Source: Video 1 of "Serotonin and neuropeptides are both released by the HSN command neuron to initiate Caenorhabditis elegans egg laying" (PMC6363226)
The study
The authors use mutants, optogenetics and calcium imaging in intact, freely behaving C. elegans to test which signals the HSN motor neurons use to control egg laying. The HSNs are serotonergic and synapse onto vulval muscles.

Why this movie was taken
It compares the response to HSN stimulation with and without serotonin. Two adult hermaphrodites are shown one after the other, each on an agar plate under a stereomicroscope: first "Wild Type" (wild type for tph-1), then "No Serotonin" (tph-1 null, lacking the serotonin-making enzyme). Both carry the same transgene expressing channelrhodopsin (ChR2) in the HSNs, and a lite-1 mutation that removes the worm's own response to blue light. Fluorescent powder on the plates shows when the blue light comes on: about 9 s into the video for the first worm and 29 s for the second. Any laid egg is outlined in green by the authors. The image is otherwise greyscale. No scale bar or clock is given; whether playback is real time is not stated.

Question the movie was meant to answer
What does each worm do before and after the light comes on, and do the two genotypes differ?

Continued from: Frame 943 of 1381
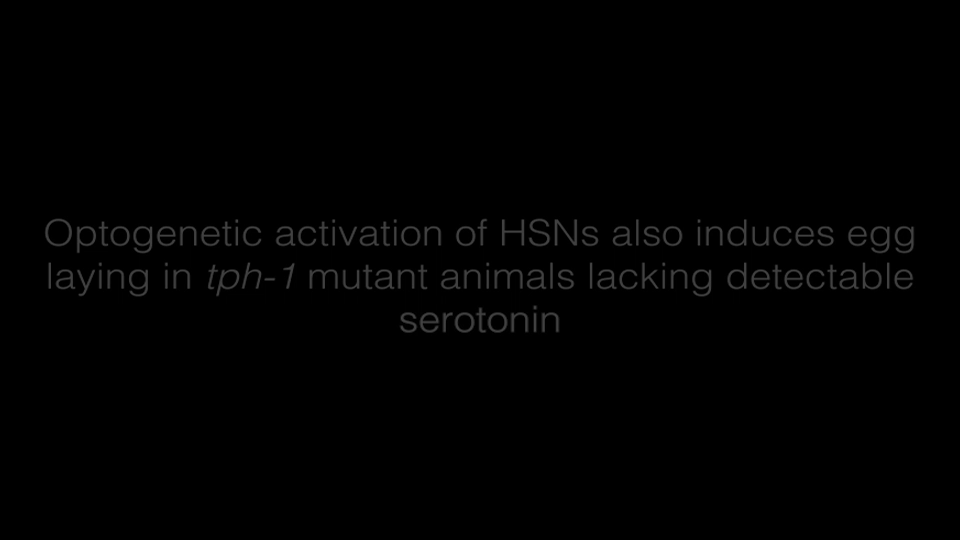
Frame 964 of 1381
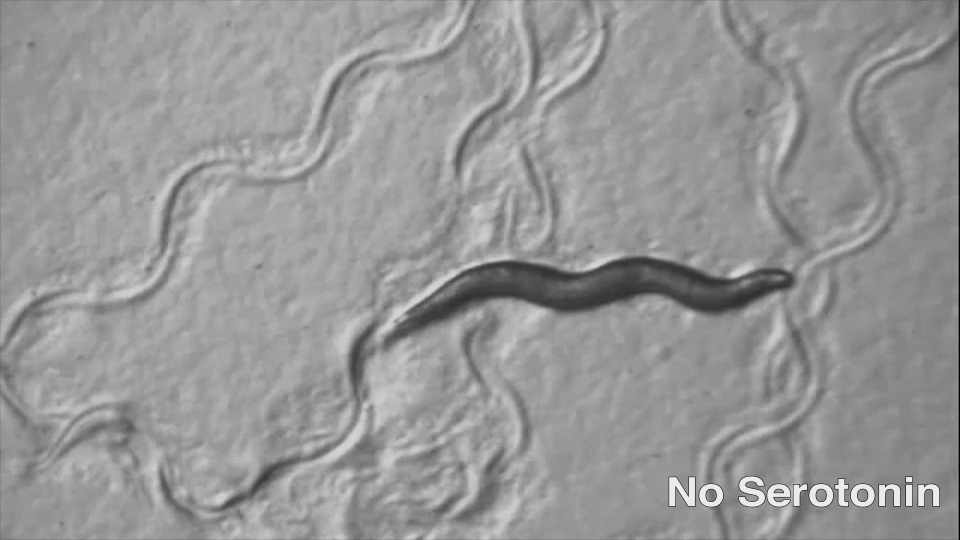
The serotonin-deficient worm is now in view, and her egg-laying circuit shows no sign of release: her mid-body outline is smooth, with no bulge or outlined egg. No powder glow is evident, so this is probably her unstimulated baseline, though one view is too little to rule out spontaneous laying soon afterwards. From other work, tph-1 mutants lack detectable serotonin and accumulate fertilised eggs, although their egg-laying circuit still responds to added serotonin (PMC2714043). Her uterus may therefore be well stocked, which could help a bout once the HSNs are driven, but its contents cannot be resolved here.

Her body-wall muscles hold a regular series of alternating bends, so losing serotonin synthesis has not abolished the coordinated posture used for crawling. The finely tapered end, probably her tail, lies against a groove that continues behind it, which suggests recent forward crawling; movement itself has yet to be seen. Without an egg or a resolvable vulva, her ventral side remains unidentified.

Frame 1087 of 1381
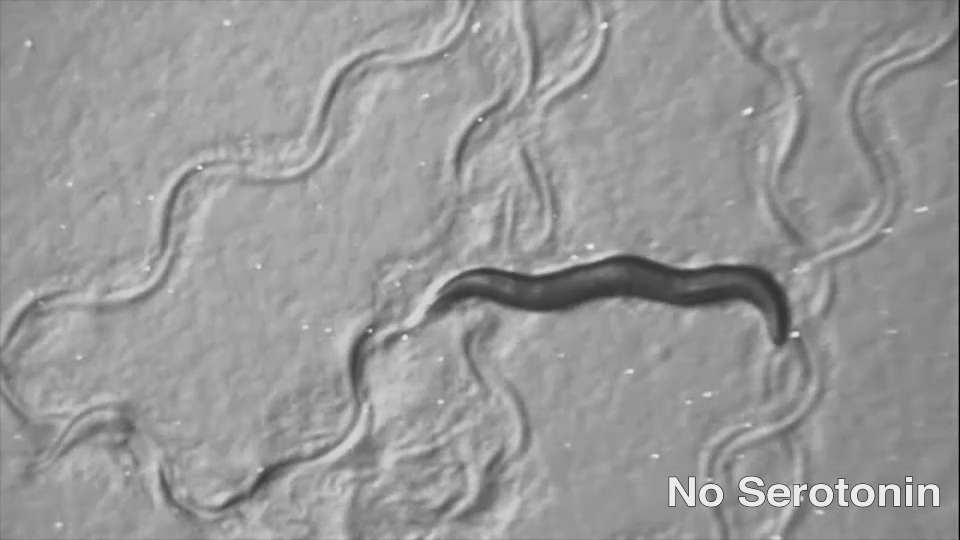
The serotonin-deficient worm's HSNs are now being stimulated, but her vulval muscles have released no egg. The powder begins to glow between frames 1054 and 1057, after an egg-free baseline of about 90 frames. That is too brief to exclude spontaneous laying later, but it gives some control. About 30 frames of light have passed with no bulge, slightly longer than the 25 or so that preceded the first worm's first bulge. So small a difference between two animals does not show that losing serotonin slows the response. The two glows lie about 657 frames apart, fitting the stated 20 s at roughly 33 frames per second, so these 30 frames are about 1 s.

Before the light, her head swings side to side and probes ahead, while the body barely advances. Around light onset the head withdraws as the body bends deepen, but her tail stays in place, so this is a pull-back of the front rather than a clear reversal. The head then curls sharply to one side, and her tail begins to inch forward. With lite-1 mutated, this may simply be spontaneous exploration.

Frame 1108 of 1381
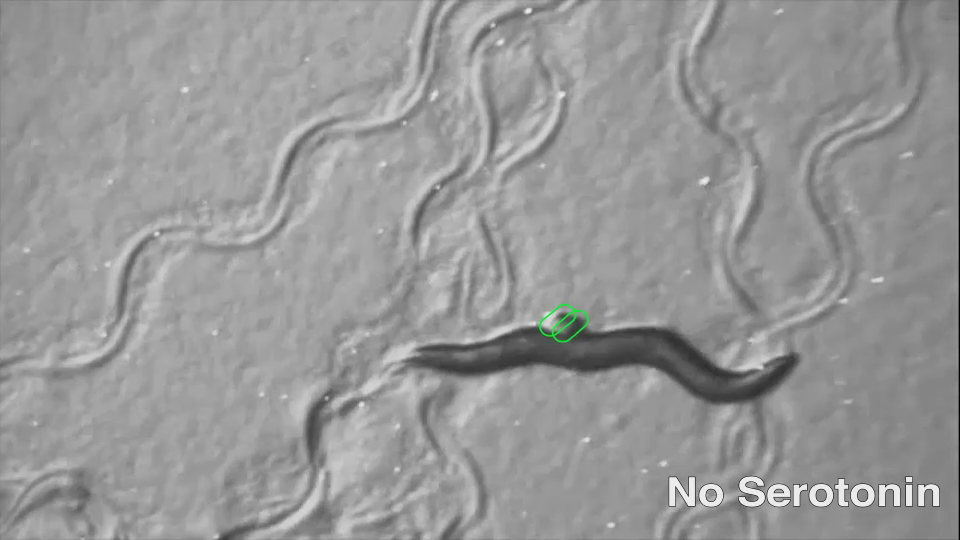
The serotonin-deficient worm's vulval muscles have now opened the vulva and released two eggs almost together. Her mid-body is smooth at frame 1093, a dark hook protrudes at 1096, and two overlapping eggs are outlined by 1099. Release therefore starts about 40 frames after the powder began to glow, roughly 1.2 s, against about 25 frames in the first worm, though one animal each cannot establish a real delay. Release so soon after an egg-free baseline suggests that driven HSNs can excite these muscles without serotonin, probably through co-released neuropeptides; a spontaneous event is still possible.

The first worm's eggs came singly, 30 to 60 frames apart. This pair may have left in one strong contraction or two in quick succession, perhaps because retained eggs were queued at the vulva.

The eggs mark her ventral side, so the earlier head curl was dorsal. Her head now swings ventrally while the tail slides slightly forward along its groove, so head bending continues through the release.

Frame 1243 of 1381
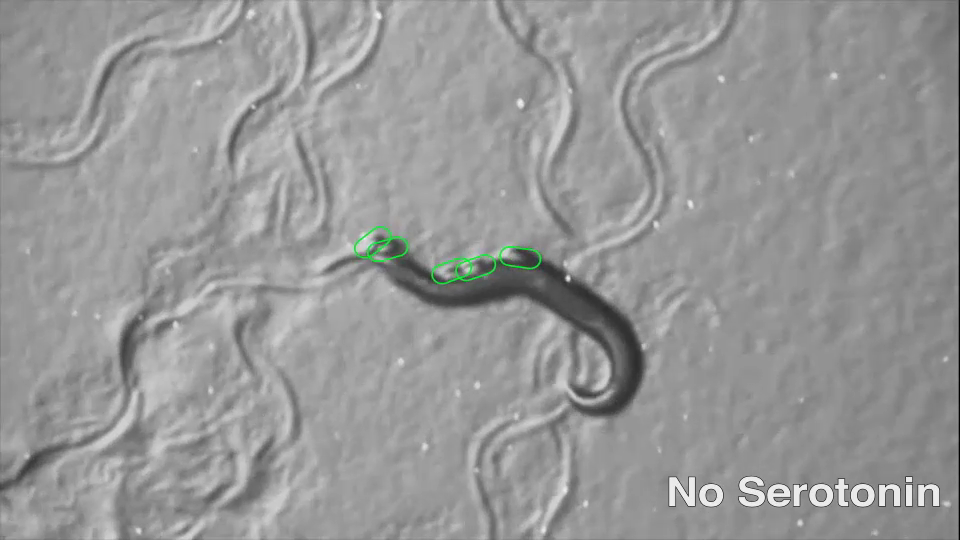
The serotonin-deficient worm sustains a bout: her vulval muscles release a second pair of eggs, then a fifth egg singly. A bulge protrudes at frame 1144 and the second pair is outlined by 1147, headward of the first; a stubby bulge protrudes from her ventral side at 1222, and the fifth egg is outlined there by 1225. Five eggs within about 170 frames of light onset, against about 250 in the first worm, argue against a chance event and indicate that this worm does not need TPH-1-made serotonin for vigorous release during HSN stimulation. Co-released neuropeptides are the likely alternative, though unseen. The faster count may reflect a fuller uterus rather than stronger drive.

The repeated pairing fits eggs queued at the vulva; the gap of nearly 80 frames before the fifth may mean that uterine refilling briefly limits release.

Her crawling is interrupted in that same gap. She reverses briefly between about frames 1174 and 1192: her tail slides back by nearly a tenth of a body length, and her head withdraws and leaves disturbed lawn ahead of it. She then pauses before moving forward again from about 1207, so that her tail reaches the first pair, and the fifth egg follows. The first worm also reversed between releases and laid again only once moving forward. Her head now curls deeply dorsally.

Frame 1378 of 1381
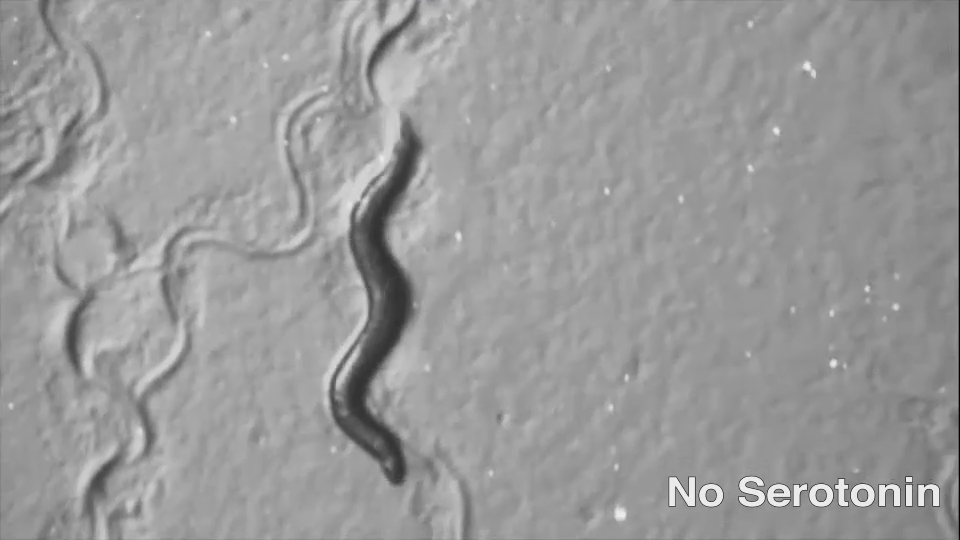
The serotonin-deficient worm's vulval muscles release a sixth egg, so a full bout follows HSN stimulation without serotonin. A bulge protrudes at frame 1270 and the egg is outlined by 1273 on the convex ventral side of a dorsal bend, about 48 frames after the fifth. This shorter gap means that any uterine refilling delay was temporary. No seventh is evident over the next 105 frames although the powder still shines, perhaps because few eggs remain near the vulva or the muscles are refractory.

She laid six eggs in about 215 frames of light, the first worm in about 285. The two responses look broadly alike, which supports another effective HSN output, probably neuropeptides. One animal each, without a ChR2-inactive control, cannot exclude a smaller serotonin contribution, especially under natural HSN activity.

Her body-wall muscles carry her forward off all six eggs; she nearly stalls between 1333 and 1355, then resumes crawling.

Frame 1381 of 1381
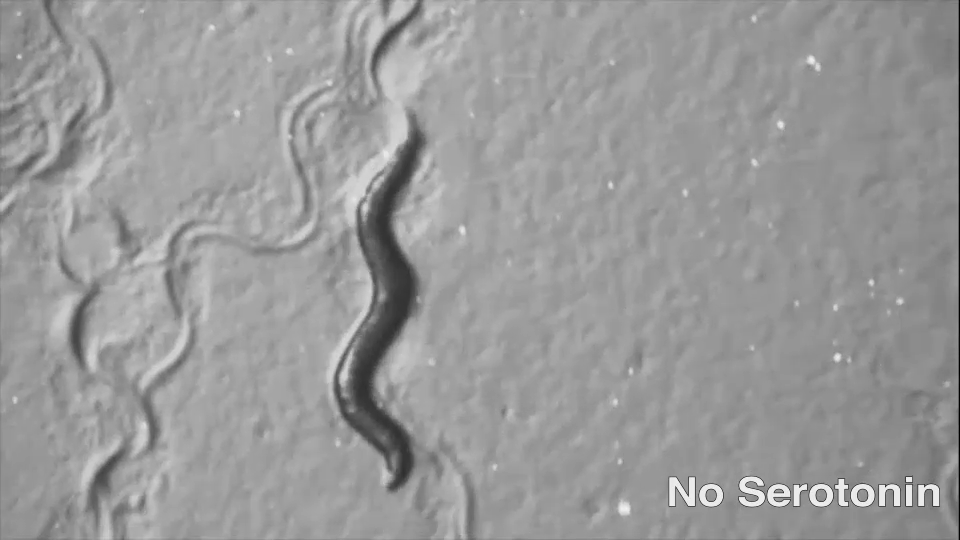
The serotonin-deficient worm's egg-laying circuit produces no new output in these last frames, roughly a tenth of a second. Her mid-body outline stays smooth, with no bulge or seventh egg, while the powder still glows. Her count therefore ends at six, equal to the first worm's, but the recording stops too soon to say whether her bout is over or only paused.

Her locomotor system is still active: once the slight drift of the whole field is discounted, her whole body slides forward by one or two per cent of its length, while the bends stay nearly fixed on the lawn. Her head tip curls away from the side on which her eggs emerged, so the dorsal head muscles are probably now shortening to start the next half-wave.

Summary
In the egg-laying circuit, the HSNs excite vulval muscles, whose contraction opens the vulva and expels eggs supplied by the uterus. Here ChR2 presumably depolarised the HSNs; neuron and muscle activity were not visible. The two powder glows lie about 657 frames apart, so the stated 20 s between them gives roughly 33 frames per second of video; real time is unknown.

The first worm, which can make serotonin, crawled without laying from frame 304 until light onset at 397–400. Her first egg began to emerge at 424, about 25 frames (0.8 s) after onset. Five more followed singly, outlined by 469, 529, 595, 652 and 685. None followed up to about 751.

The tph-1 worm laid nothing from 964 until light onset at 1054–1057. Two eggs were out by 1099, the first emerging about 40 frames (1.2 s) after onset; two more were out by 1147, then one each by 1225 and 1273. None followed up to 1381. Both worms kept crawling, and each reversed briefly once during its bout (487–502 and 1174–1192).

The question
Neither worm laid an egg in the observed period before light, and each laid six soon after it, in about 285 frames of light (first) and 215 (tph-1), so the genotypes look broadly alike. Frames 304 and 424–685 show this for the first worm, 964 and 1096–1273 for the tph-1 worm.

The movie answers partly. It shows clearly that a worm unable to make serotonin by TPH-1 can lay a vigorous bout during HSN stimulation. It does not identify the signal that acts in place of serotonin. Neuropeptides are a likely candidate: in other work, HSN-evoked egg laying depends on serotonin and the neuropeptide NLP-3, and is reduced when both are missing (PMC10081309). With one animal each, short baselines and no ChR2-inactive control, small differences in delay or rate, and a serotonin role under natural HSN activity, remain open.

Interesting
1. The serotonin-deficient worm released her first four eggs as two pairs (1099, 1147), whereas the first worm's came singly. Retained eggs may have queued at the vulva, or her vulval muscles may have relaxed more slowly. Confidence is low. Counting uterine eggs before light and imaging vulval muscle calcium in both genotypes would test this.

2. Both worms stopped at six eggs while the powder still glowed, with no seventh for about 65 frames (first) and 105 frames (second). Eggs near the vulva may have run out, or ChR2, HSN release or muscle responses may have declined. Feedback is another possibility: in other work, passing eggs activate the uv1 cells, whose tyramine inhibits the HSNs (PMC5142809). The pause is clear; its cause is not, and the cuts may hide a resumption. Longer recordings with HSN and muscle calcium, and egg counts afterwards, would separate these.

3. Eggs emerged from clearly convex (592, 649, 1270), nearly straight (526) and concave (685, 1144) ventral bends, and each worm reversed in the pause before a release, laying again only after forward crawling resumed (third egg of the first worm, fifth of the second). Strong HSN drive may override posture dependence, while reversals may delay release or simply fall in the gaps by chance. Confidence is low. Scoring bend phase and reversals at many releases, at graded light intensities, would test it.

